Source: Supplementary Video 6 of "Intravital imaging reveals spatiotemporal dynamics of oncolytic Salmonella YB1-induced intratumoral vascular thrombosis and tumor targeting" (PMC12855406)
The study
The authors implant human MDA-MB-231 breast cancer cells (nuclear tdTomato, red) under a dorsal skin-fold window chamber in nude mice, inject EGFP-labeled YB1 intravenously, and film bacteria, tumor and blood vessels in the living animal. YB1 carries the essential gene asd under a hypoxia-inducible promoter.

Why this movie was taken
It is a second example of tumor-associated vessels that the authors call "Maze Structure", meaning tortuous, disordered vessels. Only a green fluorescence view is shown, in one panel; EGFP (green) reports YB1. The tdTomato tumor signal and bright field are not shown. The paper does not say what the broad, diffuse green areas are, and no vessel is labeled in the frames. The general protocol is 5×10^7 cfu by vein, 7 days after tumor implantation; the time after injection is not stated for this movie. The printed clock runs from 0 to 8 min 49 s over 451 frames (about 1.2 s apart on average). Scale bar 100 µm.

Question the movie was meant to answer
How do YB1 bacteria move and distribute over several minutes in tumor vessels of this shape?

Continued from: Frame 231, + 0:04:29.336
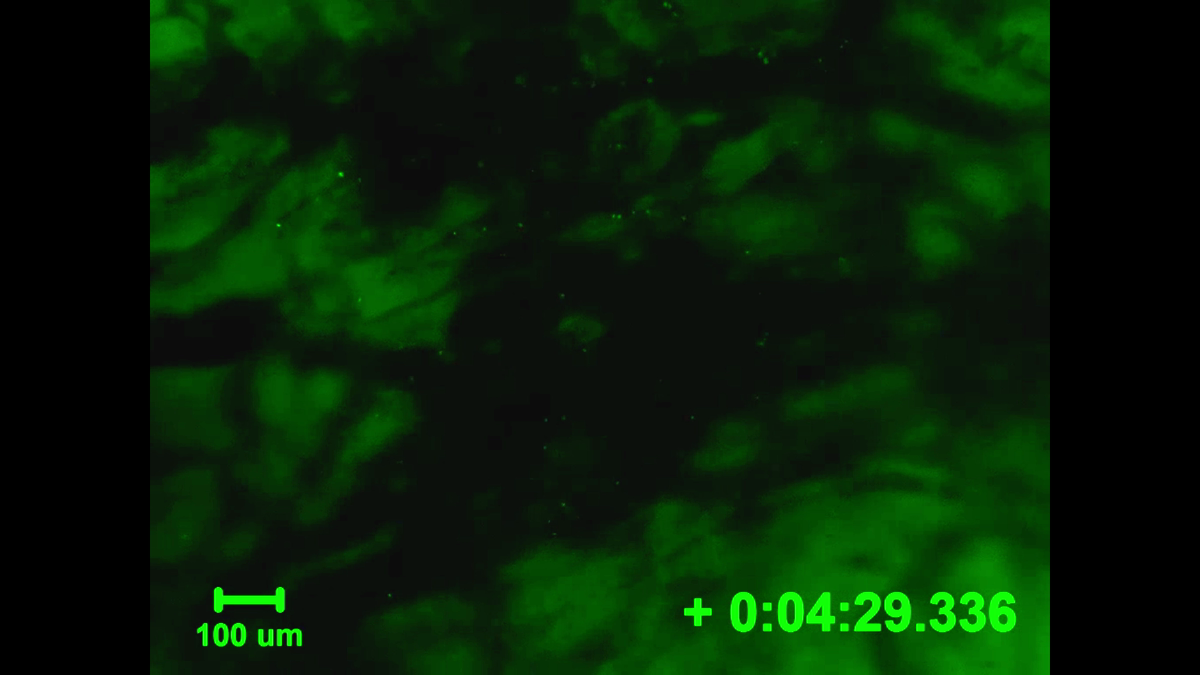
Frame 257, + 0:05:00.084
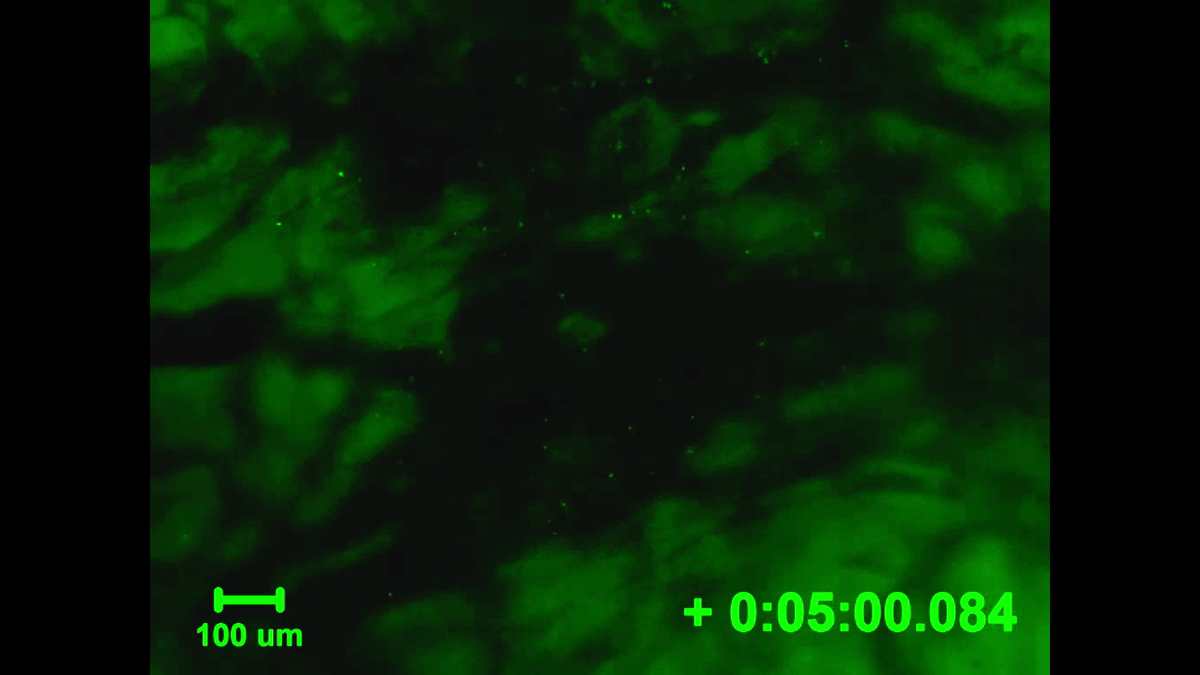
YB1 travel on several routes over these 31 s while the long-held cells stay put. One cell crosses the left-hand tissue from its lower part toward its upper edge, covering about 60 µm at 2-3 µm/s, so the routes run over or under the hazy patches as well as through the dark gap. At the far end of the line past the central row, a cell arrives by a short track near 4:48 and is held there, beyond the tissue right of the row. Delivery along the shared line followed by capture would explain it.

Low in the dark gap, a faint cell brightens at 4:34.6 and by about 4:46 lies some 15 µm away, where it remains. At 1 µm/s or less, slipping along a wall and re-adhering would fit. Higher in the gap, a cell appears by 4:55 and advances about 20 µm by 5:00, and another moves on the right-hand tissue from 4:56.5. The point at the near tip of the lower-right tissue has no track, so arrival and focus change cannot be separated there.

The two cells on the left-hand tissue, the row and the close pair above the lower-right tissue stay in place.

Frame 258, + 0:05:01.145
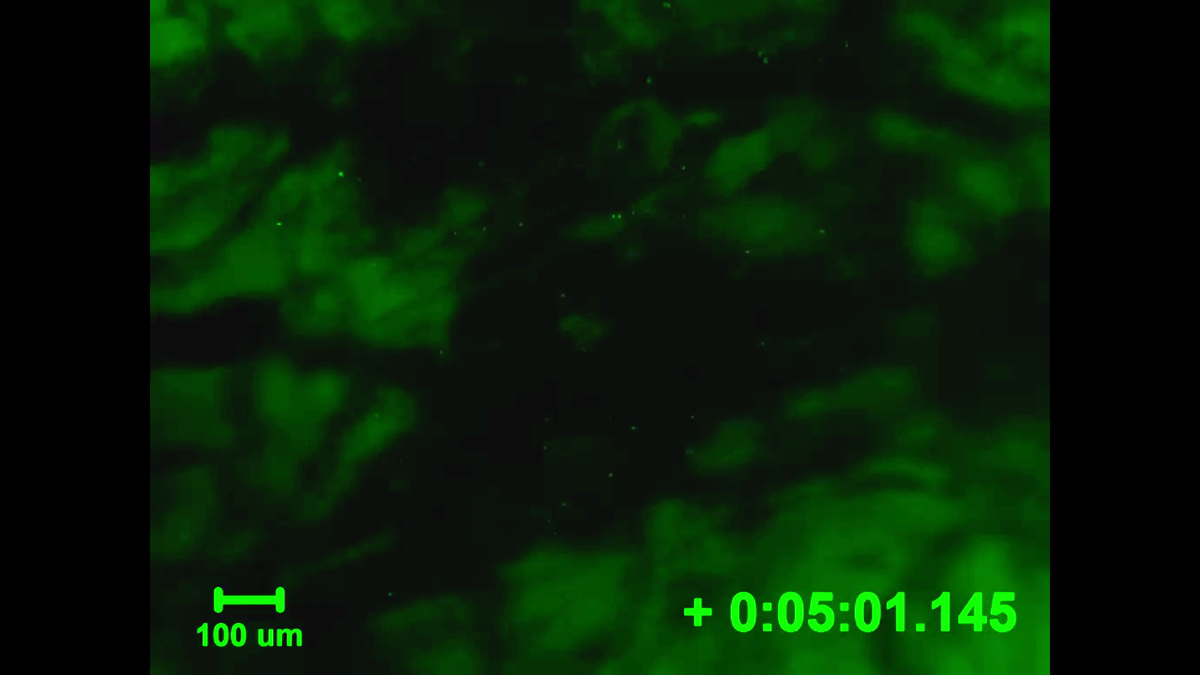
YB1 barely redistribute over this 1.1 s. The two bright cells on the left-hand tissue, the short central row, the cell beside the lower-right tissue and the recently re-held cell low in the gap keep their places, so nothing suggests a sudden burst of flow.

Two cells already in motion go on moving. The one in the gap gains about 5 µm in the direction it has taken since 4:55, and one on the right-hand tissue gains about 10 µm, again along its previous line. Slow plasma or dragging along a wall fits both, since their neighbours stay fixed.

The cell at the near tip of the lower-right tissue fades without moving, as do faint points elsewhere, while the tissue patches lose fine texture. Such widespread simultaneous dimming points to compression or focus rather than coordinated detachment or loss of EGFP.

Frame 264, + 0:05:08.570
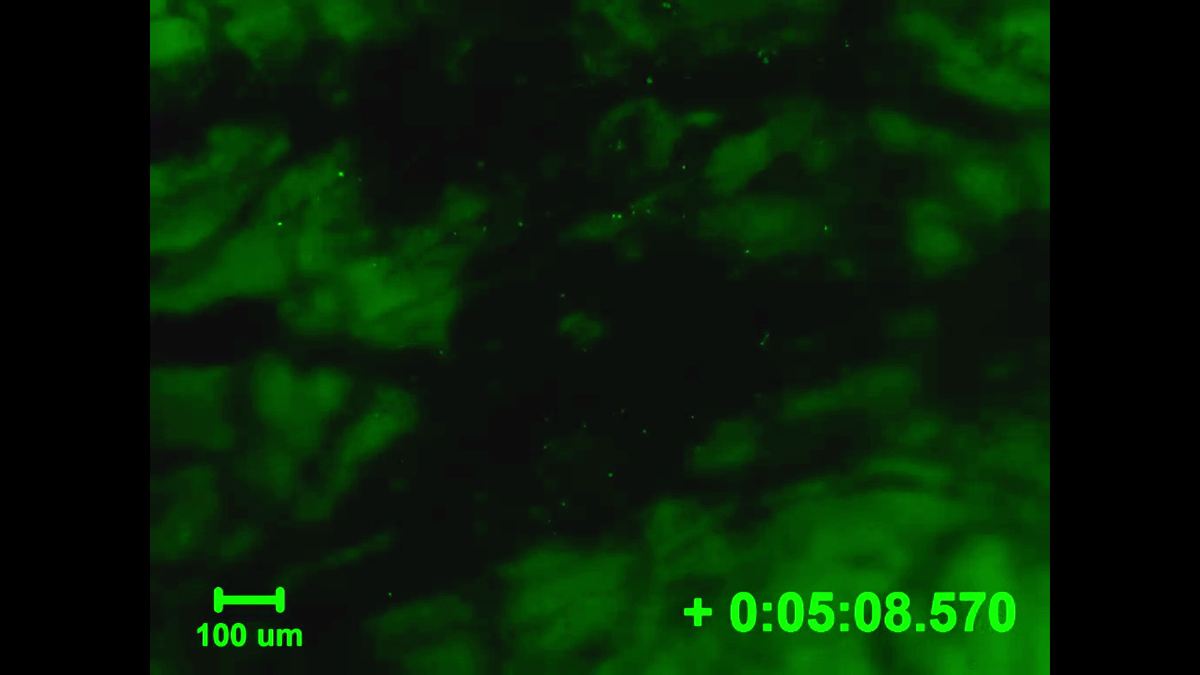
A few YB1 cells in and beside the dark gap keep moving among retained neighbours. The gap cell that was already drifting advances nearly 20 µm in these 7.4 s, at roughly 2 µm/s, in the same direction as before. A second cell in the gap moves about 10 µm from 5:05, and the one at the tip of the lower-right tissue also shows about 10 µm of drift. All three move away from the left-hand tissue side, as cells in slow plasma or dragging along vessel walls might; sustained free swimming would normally be faster. The cell just below the first one and the two bright cells on the left-hand tissue hold position, so tissue movement is not the cause.

The close pair above the lower-right tissue brightens by 5:03.3, and its second member becomes distinct by 5:05.4. Both then stay together, as expected of retained cells returning to focus or bobbing on tethers, though a new arrival is possible.

More points also become visible beside the central row, but tissue texture sharpens at the same time, so they are weak evidence for recruitment.

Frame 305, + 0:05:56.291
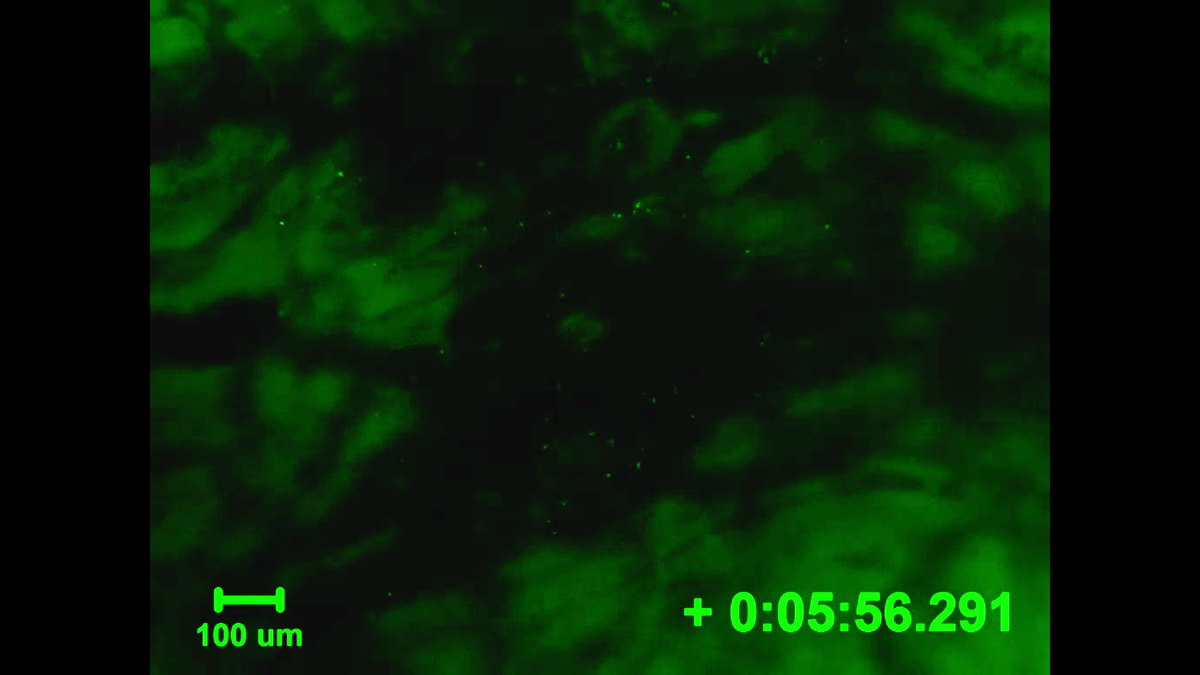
YB1 stream through the lower dark gap over these 48 s and part onto several branches, while long-held cells stay put. The drifting cell of the last interval turns toward the lower-right tissue and goes on for about 50 µm at near 1 µm/s. From 5:30, more cells leave a small area near the middle of the gap. One runs about 90 µm away from the left-hand tissue at roughly 4 µm/s, along the route first used near 0:20, and others cover 40-50 µm on the same or a nearby line. By contrast, one heads back toward the left-hand tissue side and slows. Cells fanning out from one place onto lines used before suggest a vessel junction; a shared start followed by independent swimming is possible but fits the reused lines less well.

Across the upper gap, another cell begins at the old site of the first close pair and creeps about 18 µm along their line.

At the right end of the central row, a point brightens by about 5:24 and stays, while the older row members hold position. It may be newly caught or risen into focus; division is a poor explanation, since Salmonella needs at least about 20 min per doubling. The close pair above the lower-right tissue dims in place.

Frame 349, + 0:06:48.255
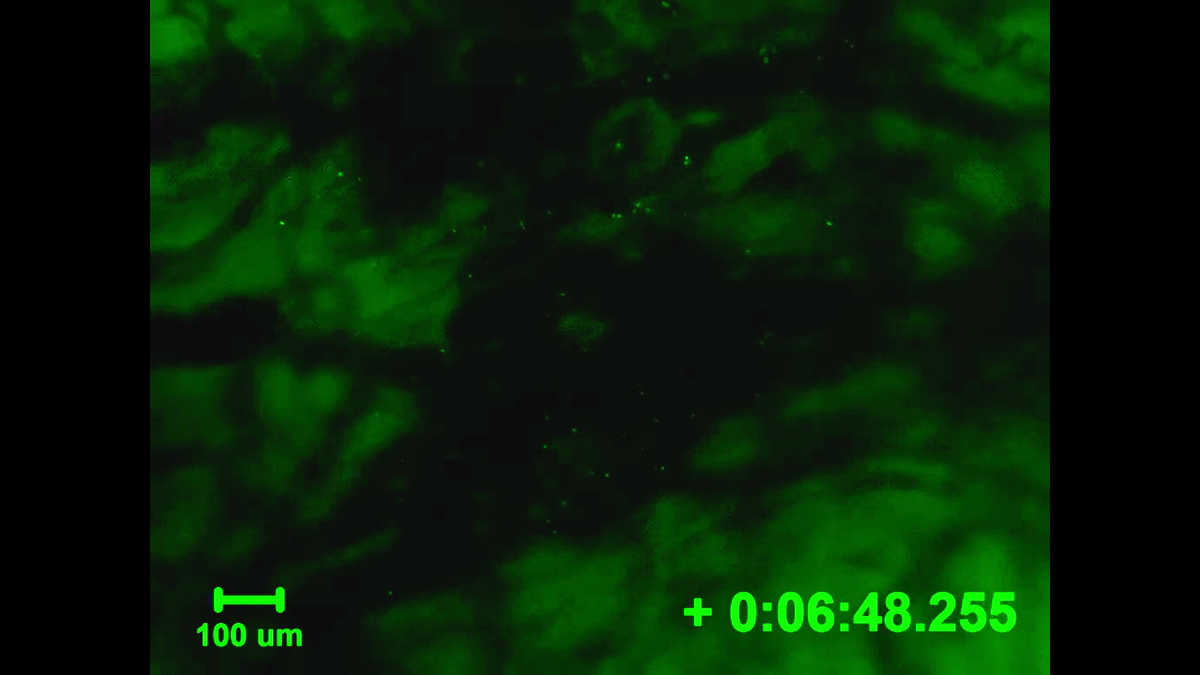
A YB1 cell crosses the whole left-hand tissue, and others travel known routes at the same time. Just before and after 6:00, two cells enter from the dark space beside that tissue and part: one turns toward the upper edge at about 8 µm/s, and the other runs under the tissue toward the gap. The second covers roughly 300 µm by 6:46, with pauses near 6:12 and 6:28, averaging about 7 µm/s. It then stops at the edge of the gap, at the site the first close pair once occupied. Stop-and-go travel to a repeated stopping place fits a branching channel with a narrow or sticky spot. Host-cell crawling is too slow.

Farther along the line, a cell from the right end of the central row area runs nearly 70 µm onward at 6:18-6:32, toward a cell already held near the tissue beyond, so the two close points seen there at 6:48 may include a true arrival.

In the lower gap, cells continue along the branches away from the left-hand tissue, one for about 75 µm. The two cells on the left-hand tissue and the older row members remain, still favouring attachment or trapping.

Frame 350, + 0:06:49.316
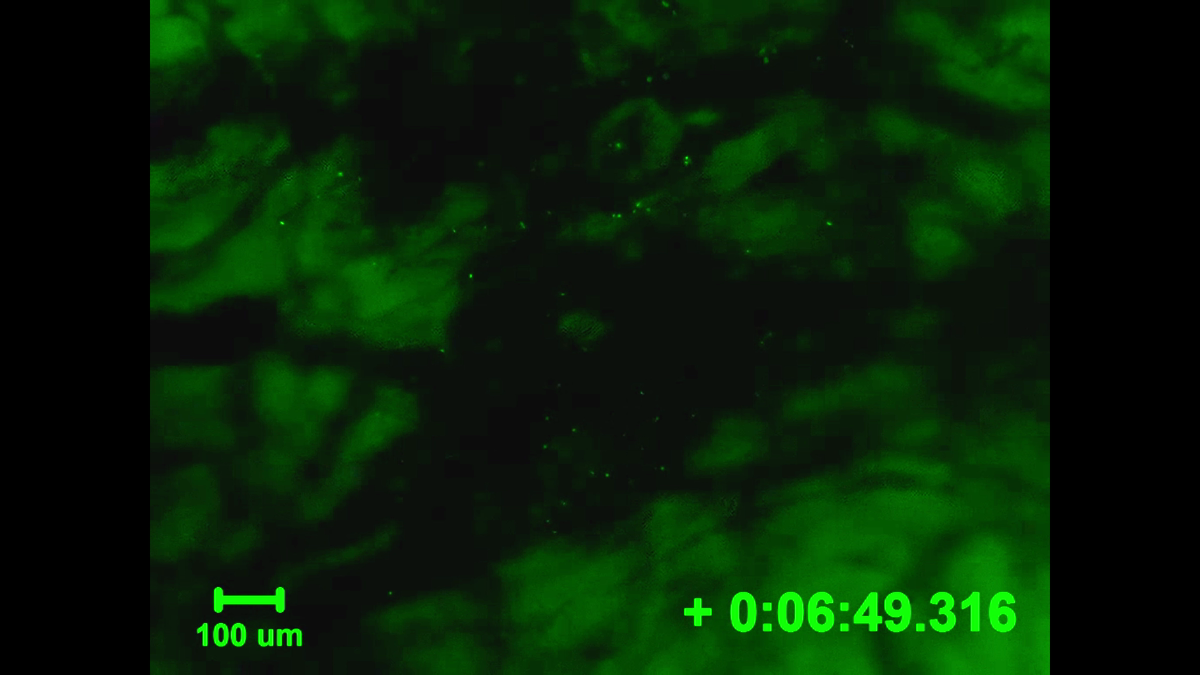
YB1 do not visibly redistribute over this 1.1 s. The two bright cells on the left-hand tissue, the short central row and the two close points above it hold position. The points above the row are therefore at least briefly retained rather than passing, though one more second cannot separate capture from cells that came into focus.

The close pair above the lower-right tissue, faint for the past minute, is again resolved as two points at about the same site. That favours earlier dimming from focus or image quality over detachment. A cell where the left-hand tissue meets the dark gap brightens in place, while one near the lower-right tissue dims in place. Tilting on a tether could do this, but changes this small are within frame-to-frame variation.

The lower-right tissue patches change slightly in edge and shading without carrying nearby bacteria, so this is not evidence of flow or EGFP spread.

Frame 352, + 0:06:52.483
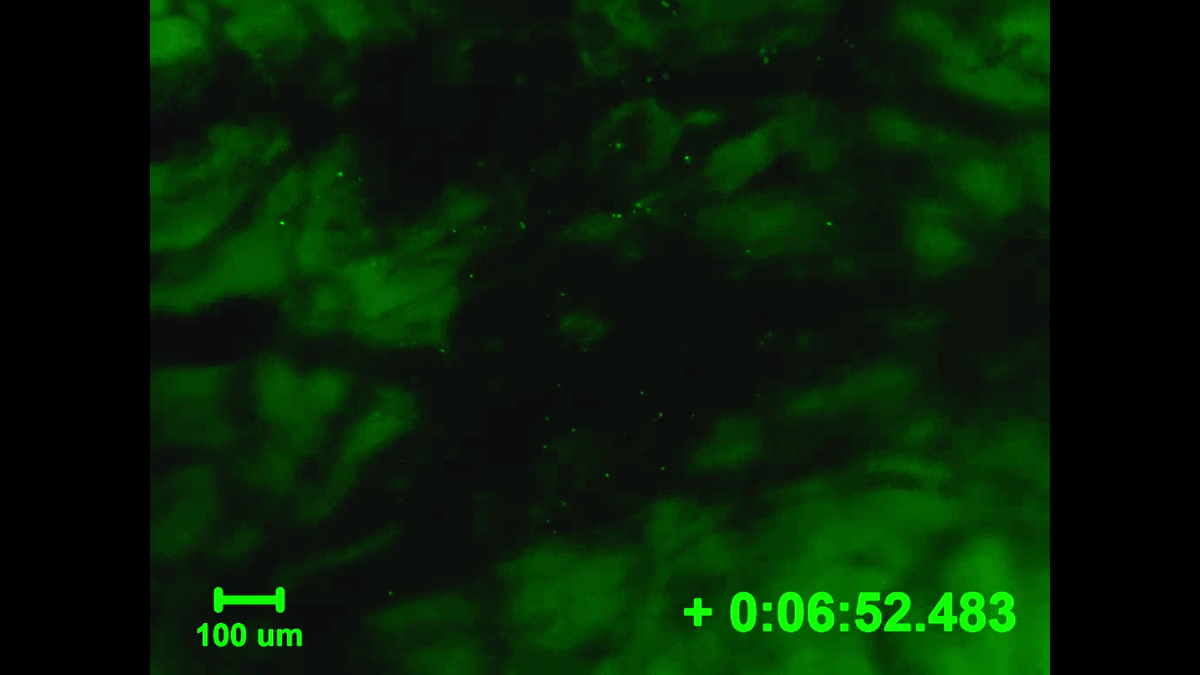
YB1 stay largely in place over these 3.2 s, but the two close points above the short central row no longer look like a lasting pair. By 6:51.4 one point dominates there, and at 6:52.5 only a single point is distinct, at nearly the same site. One bacterium may have detached or tilted out of focus while its neighbour remained held, so the second cell's stop now looks brief at best.

In the dark gap above the lower-right tissue, one cell advances about 8 µm, near 2 µm/s, in the direction it was already taking. Slow flow or dragging along a wall fits this continued motion. The two bright cells on the left-hand tissue, the cell newly stopped at the edge of the gap and most of the older row members hold position, which rules out a general release. The cell where the left-hand tissue meets the dark gap dims in place, as a wobbling tethered cell might.

The tissue patches lose fine texture at the same time, probably from compression, so changes in brightness alone are weak evidence for exchange.

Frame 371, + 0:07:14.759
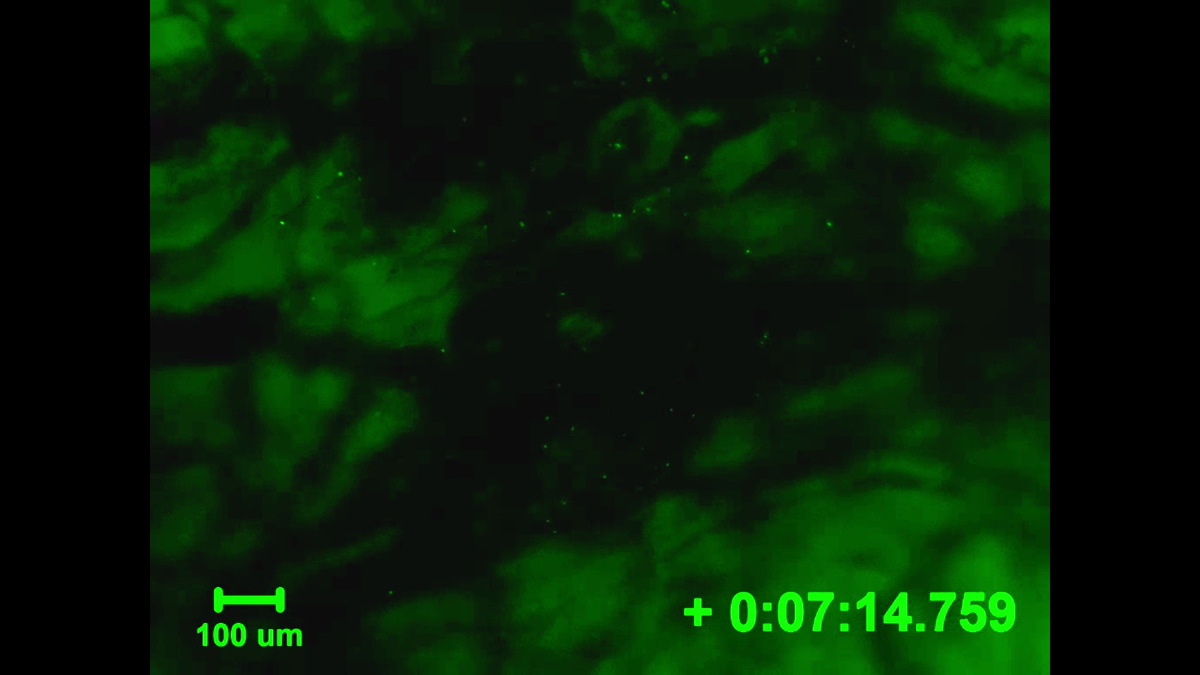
YB1 retained near the central row break loose and move on during these 22 s. The bright point at the right end of the row, held since about 5:15, sets off near 7:02 and travels about 50 µm along the familiar line, at roughly 4 µm/s. It had been stopped for well over a minute, so retention here can be reversed by tether failure or a change in flow. At the edge of the left-hand tissue, the cell that stopped near 6:46 is gone at 7:14.8, too quickly to follow. Within that tissue, a third cell takes the branch toward the upper edge, moving about 20 µm from 7:07.

In the lower gap, two movers continue: one edges about 10 µm closer to the lower-right tissue, and the one above it goes roughly 20-25 µm in a similar direction. The cell long fixed beside that tissue stays put, as do the two bright cells on the left-hand tissue, the older row members and the cell held beyond the row. The close pair brightens in place from about 7:07, consistent with tilting or a return to focus.

Transport is thus continuing on several routes at once, beside firmly held cells.

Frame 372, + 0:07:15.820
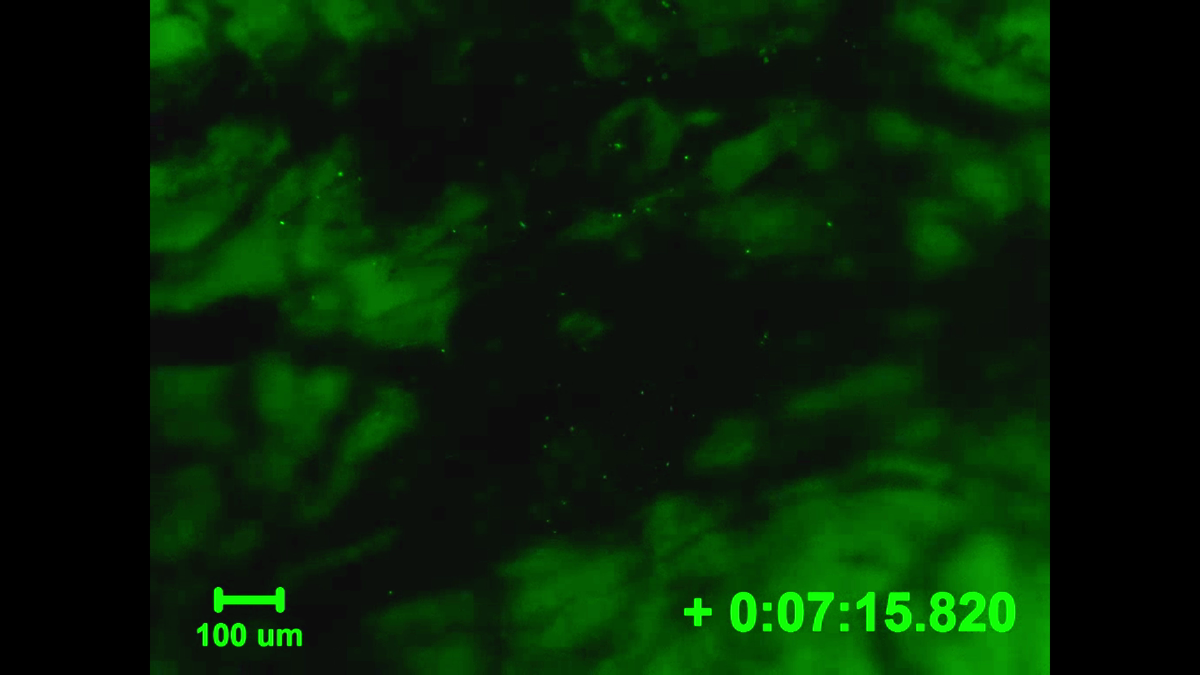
YB1 show only one clear movement over this 1.1 s. The cell that left the right end of the central row gains about 5 µm along its line, as continued slow travel would give. The two bright cells on the left-hand tissue, the older row members and the cell held beyond the row keep their positions. The close pair above the lower-right tissue is still resolved as two points with the same spacing and orientation, as expected if both cells are held rather than tumbling freely.

The drifting cell near the lower-right tissue shows no visible step, but at its recent pace of about 0.5 µm/s none would be expected in one second. This interval therefore cannot tell renewed holding from steady drift.

The lower-right tissue softens in texture and its dark cleft changes shading while the nearby pair stays fixed. Compression or a small focus change explains this better than flow or EGFP spread.

